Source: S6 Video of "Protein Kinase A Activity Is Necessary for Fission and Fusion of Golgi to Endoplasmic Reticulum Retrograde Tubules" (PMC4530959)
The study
The authors use the drug brefeldin A (BFA), with or without inhibitors of protein kinase A (PKA), to study membrane traffic from the Golgi to the endoplasmic reticulum in cultured cells. They follow fluorescently tagged Golgi proteins in live cells.

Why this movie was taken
It shows BFA without a PKA inhibitor, for comparison with movies of the same marker in BFA plus inhibitor. It films a live NRK cell (rat kidney fibroblast line) transiently expressing GalT-YFP, the transmembrane domain of β-1,4-galactosyltransferase fused to YFP on its luminal side, used as a resident Golgi membrane protein. Single panel, greyscale; brighter means more GalT-YFP. BFA was used at 5 µg/ml, at 37°C, with a 60x oil objective and a CCD camera. The printed clock (minutes:seconds, apparently from the start of treatment, as in the related figures) runs from 06:07 to 16:16; 88 frames, so about 7 s apart if evenly spaced. Scale bar 5 µm.

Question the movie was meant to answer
How does the distribution of GalT-YFP in the cell behave over time during BFA treatment alone?

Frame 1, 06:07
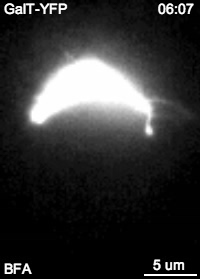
The Golgi of this NRK cell is still holding most of its GalT six minutes into BFA, but it has begun to put out tubules. GalT's transmembrane domain normally keeps it in trans-Golgi cisternae, while the ribbon stays in place through a balance of ER export and COPI-dependent retrieval, anchored near the centrosome by microtubules. From other work, BFA traps Arf1-GDP with its exchange factor, so Arf1 is not activated and COPI falls off the membrane. Golgi membranes then extend tubules along microtubules, usually pulled by kinesin, and once some fuse with the ER, resident enzymes can drain into it within minutes. The experiment asks how this proceeds with PKA active, as the reference for inhibitor-treated cells.

Here GalT-YFP fills one compact crescent about 11 µm across, its concave side probably cupping the nucleus. From one end a faint, thin tubule reaches roughly 4 µm into the cytoplasm, beside a short process with a swollen tip; a fainter stub rises from the convex face. The surrounding cytoplasm carries only weak haze, with no clear ER network or nuclear rim, so large-scale mixing with the ER has not occurred. The ribbon is saturated, so modest early loss would be hidden.

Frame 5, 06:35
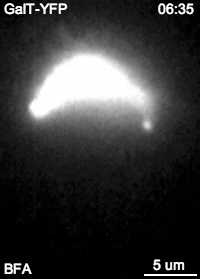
The Golgi ribbon still holds most of its GalT, and its first tubules have not yet become a lasting drain into the ER. The long tubule fades over about 20 s, and the stub on the convex face is lost sooner. The tubule could have retracted, broken off, or fused with the ER and emptied. With no ER network or nuclear rim lighting up, nothing favours fusion, and a few tubules' worth of GalT might be too dilute to see there.

The end of the ribbon that bore the tubule now drops below saturation, and the neck to the swollen tip thins to a faint trace while the tip itself dims. This is mostly defocus rather than GalT leaving: the saturated area shrinks by about 7%, but the outline at lower brightness widens on all sides and the halo rises with it, as expected when the same light is spread out. The tubule's disappearance could also be partly a loss of focus. Wholesale redistribution has not begun half a minute on.

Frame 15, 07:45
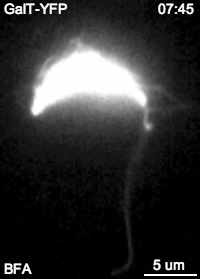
The Golgi now sends out a long membrane tubule, the kind of conduit through which BFA can later empty it, though GalT has not yet visibly reached the ER. From the swollen tip at one end of the ribbon, a thin tubule emerges by 07:10 and extends at roughly 0.4–0.5 µm/s until, at 07:31, about 14 µm of it is visible and its end meets the edge of the filmed area. Carriers moving between ER and Golgi on microtubule motors cover 0.2–3.1 µm/s in other cells (PMC4021352), so motor pulling along a microtubule is likely, with kinesin the usual candidate. Straight growth has then stopped: by 07:45 the end hooks sideways, perhaps switching tracks. The bulb is drawn back toward the ribbon just before the tubule emerges and dims as the tubule lengthens, suggesting its membrane feeds the tubule.

Finer tubules also leave that end and the convex face, so tubulation is spreading. Most GalT still sits in the saturated ribbon, and no ER network or nuclear rim appears, arguing against bulk fusion so far.

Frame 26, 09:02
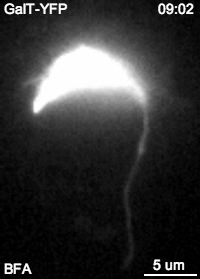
The Golgi keeps one long tubule in place for over a minute, but the tubule has not become a drain that empties the ribbon. Its far end advances and withdraws repeatedly: it turns back in a zigzag at 07:59, has lost that extension by 08:06, grows a sideways hook by 08:13–08:20, loses it at 08:27, has it again by 08:34, and withdraws it once more by 09:02. Motors pulling against membrane tension, with repeated loss and recapture of microtubule tracks, would explain this.

From about 08:34 the bulb near the ribbon moves outward and stretches into the shaft, ending about 2 µm farther along, which supports the idea that its membrane feeds the tubule. The ribbon's end there dims progressively from about 08:06 while the opposite tip stays sharp and saturated, so local export of GalT is plausible. Neighbouring fine tubules fade, and a new one leaves the opposite flank.

Small GalT-bearing pieces turn up in the cytoplasm, one at 08:06 and two by 08:34–08:41, changing place between frames; they are probably detached fragments or tubules crossing the focal plane. Fainter patches lie near the distal tubule by 08:55–09:02. Without an ER network, bulk fusion remains unsupported.

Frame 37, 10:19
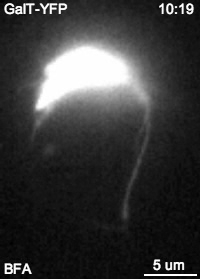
The Golgi is probably now losing GalT from the end that bears the long tubule, though the bulk stays in the ribbon. The saturated zone there recedes steadily by roughly 1.5–2 µm, while the opposite tip stays sharp, so defocus is a less likely explanation than at 06:35. Membrane could be leaving through the tubule or being pulled back into the main ribbon.

The tubule's thin distal part swings sideways by 09:16, joining a faint arc that probably follows the nuclear edge, and is largely lost by 09:51. The arc's transience argues against GalT filling the nuclear envelope. The bulb seems to travel outward, mostly after 09:37, and becomes the bright tip as the shaft regrows, consistent with motor-driven membrane supply.

By 09:30 the opposite tip also puts out a tubule about 5 µm long, which shortens, regrows, and shortens again onto a thicker base. Small mobile pieces nearby may be detached tubule fragments. Tubulation now involves both ends, without an ER network to show bulk fusion.

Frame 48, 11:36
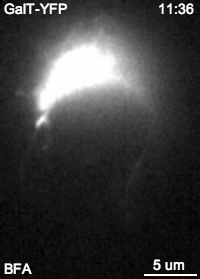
The Golgi keeps losing ground at the end that bears the long tubule, and GalT may be starting to spread into nearby membrane. The saturated zone there recedes by roughly another 1 µm, its convex edge turns ragged, and the haze beyond it widens and brightens, especially after 11:22. This could be GalT entering adjacent ER, or ribbon membrane loosening or leaving focus. A small focal shift is possible, but the opposite tip stays crisp.

The long tubule holds its path until about 11:01, its shaft looking doubled near the ribbon for part of that time, then dims along its whole length to about a quarter of its contrast by 11:29, its link to the ribbon fading early. By 11:36 only a faint trace marks the same track. Dimming without shortening argues against simple retraction. Drainage into the ER after fusion would fit, as would defocus or a severed supply.

At the opposite tip, a tubule lengthens to about 6 µm by 10:54, stays clear until 11:22 and has almost gone by 11:36, while a knot at its base brightens behind a narrow neck, probably membrane being drawn out. Still no ER network or nuclear rim confirms bulk fusion.

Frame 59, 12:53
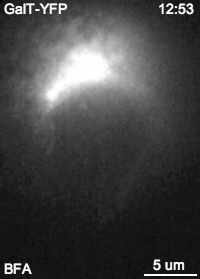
The Golgi now appears to be passing GalT into a wider membrane system, most likely the ER. Over 77 s the saturated ribbon shrinks progressively to roughly 40% of its area, receding from both ends and the convex face, while haze rises in the cytoplasm around it and out toward the cell's edges. Part of the haze is a step in overall image level at 11:50, but the cytoplasm brightens before and after that step while the empty background stays flat. Loss from the ribbon paired with gain outside it fits redistribution better than bleaching. The presumed nucleus gains less, so from about 12:11 it starts to look slightly darker than its flanks, as it would if GalT were entering ER around it. Fine structures remain visible, and faint streaks beyond the convex face suggest labelled membrane rather than blur alone. No clear ER network or nuclear rim is resolved, so fusion remains an inference.

The ribbon's concave edge holds its position best, while the knot at its opposite tip shrinks and dims, leaving a tapered end with a fine tubule about 3 µm long by 12:53. The long tubule survives only as a weak trace that changes little, so some GalT membrane persists on that track without carrying much away. Loss is now ribbon-wide, probably through several connections.

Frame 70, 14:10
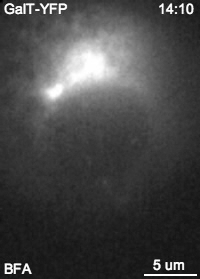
The Golgi is now emptying from within as well as from its edges, consistent with GalT draining into the ER through the joined membranes. Over 77 s the saturated ribbon shrinks to under half its area again and its interior becomes mottled, gradually from about 13:20, as if some cisternae lose GalT sooner than their neighbours. The link to the opposite tip dims gradually, leaving a compact knot about 1.5 µm long that is still saturated at 14:10. A narrow connection may restrict outflow there, or that membrane may not yet have fused.

The haze changes place more than amount: it falls slightly close to the ribbon but keeps rising a little toward the cell's edges, as expected if GalT is spreading through a continuous ER. The apparent brightening of the whole cell at 13:35 is a step in image level. The presumed nucleus, which gains nothing, stands out more as a darker area beneath the concave face, although no sharp nuclear rim or network is resolved. The knot's crisp outline makes defocus a poor explanation for the ribbon's loss; bleaching could contribute, but not to the peripheral gain.

The fine tubule at the knot fades, and the long tubule's track persists faintly to about 14:03, so visible tubules need not be the main exits. At 14:10 a small GalT spot appears near that track's far end, possibly a last fragment or tip of the tubule.

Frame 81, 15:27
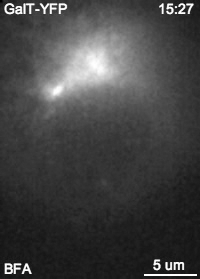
The Golgi is now close to losing its identity as a GalT-rich compartment. Over 77 s its saturated core shrinks steadily to a small patch in the middle of the former ribbon, surrounded by a diffuse, mottled remnant. The strip along the concave edge, which had held out longest, stays bright until about 14:45 and then fades, so even the most resistant cisternae are being depleted.

The knot at the ribbon's tip shrinks to about 1 µm but remains the brightest, sharpest structure, which argues against defocus. Its slower loss still fits a narrow connection or late fusion. A faint tubule about 2 µm long leaves it around 14:45 and is weak or intermittent afterward, so it shows no clear link to the loss.

Haze around the ribbon persists without an obvious further rise. GalT diluted through the extensive ER would look like this, especially as out-of-focus light from the ribbon falls, but bleaching could contribute and no ER network is resolved.

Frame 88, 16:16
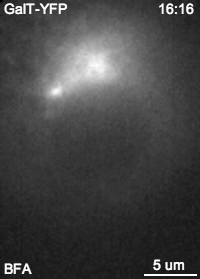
The Golgi remnant is giving up GalT more slowly now that most has left. Between 15:41 and 16:09 the bright core in the middle of the former ribbon hardly changes, holding nearly the same place, size and mottled texture. At 16:16 core and knot both dim and soften within one frame, which looks more like a small focal shift than sudden emptying. Slowing is expected as GalT approaches equilibrium with the ER, though membrane that has not yet joined could also hold some back.

The knot at the former ribbon's tip stays bright and slightly elongated until 16:09. Its tubule, about 2 µm long, persists faintly with a tiny tip spot, without visibly draining the knot. A separate small GalT spot at the far edge of the presumed nucleus, seen for the past two minutes, fades after 15:55. The cytoplasmic haze and darker presumed nucleus hold steady.

In this cell, BFA alone produced several minutes of tubulation while the ribbon shrank only slowly, then most visible loss between about 11:40 and 15:30. The ER as destination remains inferred, and dispersal is incomplete when filming ends.

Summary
The Golgi keeps GalT in its cisternae as long as Arf1 and COPI maintain its separation from the ER. From other work, BFA blocks Arf1 activation through its exchange factor GBF1, so COPI is lost, the Golgi tubulates and it then fuses with the ER (PMC4213061). In this cell, at 06:07 most GalT still sits in a compact ribbon with only short tubules. By 07:31 one end has sent out a tubule at least 14 µm long, growing at 0.4–0.5 µm/s and probably pulled by kinesin, which then bends, withdraws and regrows for minutes while the bulk of the ribbon persists. The end bearing it dims from about 08:10 and recedes until 11:36, and both ends form tubules by 09:30. Over these first five and a half minutes the bright ribbon area falls slowly, by about a quarter. From 11:36 to about 15:30 it loses about two thirds of what is left, from edges and interior, while haze rises first around the ribbon and then toward the cell's edges, leaving the presumed nucleus slightly darker. Loss then slows. At 16:16 a mottled remnant and a small bright knot remain, so dispersal is incomplete.

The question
In BFA alone, GalT-YFP goes from a compact Golgi ribbon, through a tubulating phase, to a largely diffuse distribution. The movie shows this clearly for one cell: compare 06:07 and 07:45 (ribbon plus tubules), 11:36 (one end lost), 14:10 (emptying with raised haze) and 16:16 (small remnant). It answers only partly where GalT goes. The ER is the likely destination, but no network or nuclear rim is resolved. Saturation hides early loss, and the image level steps up at 08:13, 09:37, 11:50, 13:35 and 16:09, so kinetics cannot be read from brightness and only part of the haze is real gain. Bleaching or focal drift may contribute, and filming starts after six minutes. In the authors' companion movies of the same marker, cells in BFA plus myr-PKI-A or H-89 still hold bright GalT structures and tubules at 15:01 and 54:44, which suggests retention, but these are single cells filmed at other times.

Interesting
1. The long tubule exists for about four minutes before ribbon-wide loss, then fades to about a quarter of its contrast between 10:54 and 11:29 without shortening, just before that loss begins. Tubulation may therefore be insufficient, with productive fusion, of the tubule or directly between cisternae and ER, setting the timing. Confidence is moderate, since saturation could hide early drainage and the bright ribbon area shrinks slowly throughout. Two-colour imaging with an ER marker, unsaturated exposure and photoactivated GalT would test it.

2. The knot at one tip outlasts its neighbours, still saturated at 14:10 and visible at 16:16. A narrow neck or failure to fuse could retain GalT. The retention is clear; the cause is a guess. Bleaching the knot or the adjoining ribbon and following exchange would test continuity, and correlative electron microscopy could show the neck.

3. Visible loss starts at the end bearing the long tubule, and a bulb there moves outward along the shaft, by about 2 µm and later by about 6 µm more. Membrane supply or fusion may be locally concentrated. Confidence is low from one cell. Scoring many cells, labelling microtubules and cutting tubules with a laser would test it.

